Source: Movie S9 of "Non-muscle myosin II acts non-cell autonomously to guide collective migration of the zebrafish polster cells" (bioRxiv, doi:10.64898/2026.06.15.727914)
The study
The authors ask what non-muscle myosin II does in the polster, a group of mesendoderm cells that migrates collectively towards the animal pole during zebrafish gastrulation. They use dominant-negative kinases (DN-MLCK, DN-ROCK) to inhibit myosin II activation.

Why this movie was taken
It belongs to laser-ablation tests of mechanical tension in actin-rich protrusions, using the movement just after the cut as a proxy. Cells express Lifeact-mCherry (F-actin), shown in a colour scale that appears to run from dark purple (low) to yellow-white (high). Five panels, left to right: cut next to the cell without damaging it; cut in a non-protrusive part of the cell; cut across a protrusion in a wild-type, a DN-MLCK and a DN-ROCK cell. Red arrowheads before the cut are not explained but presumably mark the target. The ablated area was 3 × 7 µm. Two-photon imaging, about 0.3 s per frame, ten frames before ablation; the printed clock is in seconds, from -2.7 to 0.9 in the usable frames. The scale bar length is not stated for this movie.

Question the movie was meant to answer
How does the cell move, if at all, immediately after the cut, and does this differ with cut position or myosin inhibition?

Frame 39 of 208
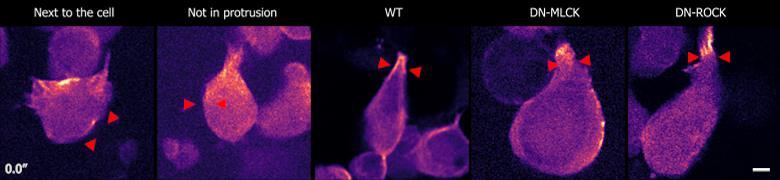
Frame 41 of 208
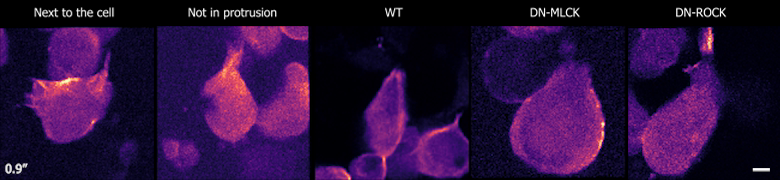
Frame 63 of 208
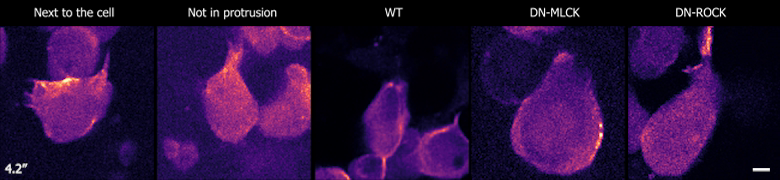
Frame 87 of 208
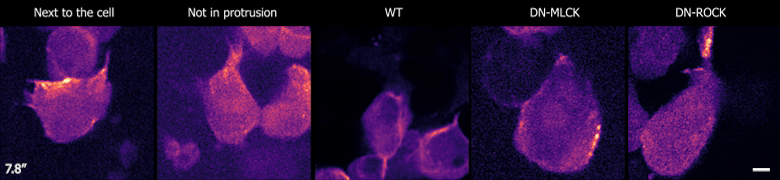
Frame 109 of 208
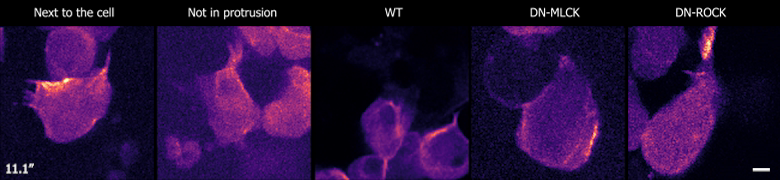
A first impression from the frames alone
The two severed flank bundles each form a bright F-actin focus, then a bar bridges them into one cap. Seen: at 0.9 s the cut end is diffuse and fairly dim. By about 2.4-4.8 s two separate bright foci sit at the ends of the two flank bundles (frames 52-67). By about 6-9 s a continuous bright bar joins them (frames 78-93), and it then swings into the band that lies inside the cell. The notes describe a bright rim but not this two-foci, then bridge, sequence. Known: wounded cells commonly assemble actin at wound edges, and contractile actomyosin can condense at free ends. Inference: the cut ends of two load-bearing bundles may contract into nodes and then be cross-linked within seconds into a purse-string-like cap. This could be a self-organised transition from a two-cable protrusion to a closed cortex. No comparable pair of foci is evident at the DN-MLCK or DN-ROCK cuts. Geometric focusing of existing actin in one optical section is an alternative.

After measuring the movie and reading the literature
Cut cell tip: two actin stumps, then bridged
In one wild-type fish cell, two actin-rich spots at a laser-cut protrusion become distinct and are then joined as the cell shortens; the spots look like stumps of bundles that were already there, and the total bright actin signal at the tip falls rather than grows.

Three tests that the first reader's idea needs cannot be run: repeat cells, z-stacks and a myosin signal at the cut. One test that could be run, whether bright actin at the tip grows, came out against it.

A wild-type polster cell points a tapered protrusion edged by two Lifeact-rich bundles, and a laser removes its tip. The first reader saw two bright foci form and a bar join them, and proposed contraction into nodes followed by a purse-string-like cap. The sequence is visible in this one cell (1 of 1 WT protrusion cuts; 1 of 3 in the movie). The weakest point between the foci falls from 0.87 to 0.64 of the dimmer focus by 4-6 s and recovers to 0.86 by 8-11 s. A second detector finds a clear dip in 21 of 37 WT images, against 5 of 37 at the DN-MLCK tip.

The onset was misread. Both foci are present in the first image after the cut and as two dark lobes in the paper's Fig. 6C. They lie near where the bundles ran and are no brighter than those bundles were. Stumps are the simplest reading. Only the left focus then brightens, by about 28%, and transiently; the right one dims; the two first move apart. Bright tip signal falls by about 37% in a fixed box.

Some measurements go the other way. Total signal in the same box rises 7-8% and the gap refills by a third. Laser wounds in Dictyostelium gather actin at 2.5-24 s, peaking at 6 s, very near the timing here. An ordinary wound response may therefore contribute, and I have raised that rival.

As the bar forms the cell front rounds up and faint material appears outside it. Blebs are known in these cells, but no membrane marker shows one here. At the one off-protrusion cut a rim also moves inward with dim material outside, although no bundle pair was cut. It is a weak parallel, since it dims as it moves.

The myosin comparison carries no weight: one cell each, the DN-MLCK tip persists and brightens, and DN-ROCK stays linked to its distal bundle.

The paper plots only immediate recoil and leaves these later events undescribed in what I read. What remains new is the paired-stump geometry in a single cell. Best reading, about 0.55: pre-existing stumps carried on a retracting, rounding edge, possibly with ordinary wound actin. The authors' 30 WT ablations could show whether it recurs.

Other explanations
1. Generic wound-edge actin accumulation. FOR: Dictyostelium laser wounds accumulate Lifeact actin between 2.5 and 24 s, peak 6 s, without needing myosin II, close to the times here; gap 70 -> 93; left focus +28%; total box signal +7-8%; DN-MLCK tip rises from 108 (2.1 s) to 137 (6.9 s). AGAINST: bright-pixel content falls; HeLa enrichment is significant only after 30 s. Raised to about 0.22; it can coexist with the stumps.
2. Cut bundles contract into nodes and are cross-linked into a purse-string cap (first reader). FOR: order of events; left focus gains, then loses as the gap fills. AGAINST: foci pre-exist, right focus dims, foci first separate, bright content falls. Needs myosin imaging and 3D, neither available. About 0.10.
3. Section through a pre-existing ring or fold, or a focus shift. FOR: one plane, whole cell rounding. AGAINST: continuous motion, neighbour steady. Cannot be excluded. About 0.12 as main cause.
4. Display, bleaching or codec artefact: below 0.01.
MYOSIN CONTRAST: not usable. One cell of each; DN-MLCK keeps or regains a tip spot that brightens, DN-ROCK remains linked to its bright distal bundle across a dim gap.

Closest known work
Nearest: PMC9564287 (opened, passages). Dictyostelium laser wounds: Lifeact actin accumulates at 2.5-24 s, peak 6 s, assembled de novo, no substantial defect without myosin II. Same: seconds-scale actin at a laser wound. Differs: 0.5 µm pore, no cut bundles, no paired foci or bar. Left as new: only the paired-stump-then-bridge geometry in a cut protrusion, in one cell.
PMC9497110 (opened, passages): review; rings in large cells form by cortical flow and assembly, about 30 s in Drosophila. Slower, large wounds.
PMC6636100 (opened, passages): HeLa wounds, uniform actin, significant after 30 s, no myosin enrichment.
PMC4559901 (opened, passages): cut stress fibres retract; no joining of ends in the passages read.
PMC5010735 (opened, passages): zebrafish mesendoderm cells form blebs initially devoid of actin; no cut in the passages read.
Eight searches of titles and abstracts found no report of this sequence.

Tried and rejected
Inferno inversion. Straight-line valley, which can leave a concave tip, replaced by a minimax path; same time course. First excess measure (3541 -> 1365): its threshold follows the body level and its box changes size, so I replaced it with fixed thresholds and a fixed box; the fall is smaller, about 37% above 80 units. Bleaching, saturation and duplicate frames as causes. DN-MLCK and DN-ROCK as negative controls: cuts not equivalent. DN-MLCK peak at 0.9 s discarded because it lay away from the tip. Tracking after about 13 s unreliable, not used. My earlier claim that wound actin is too slow: withdrawn after opening PMC9564287.

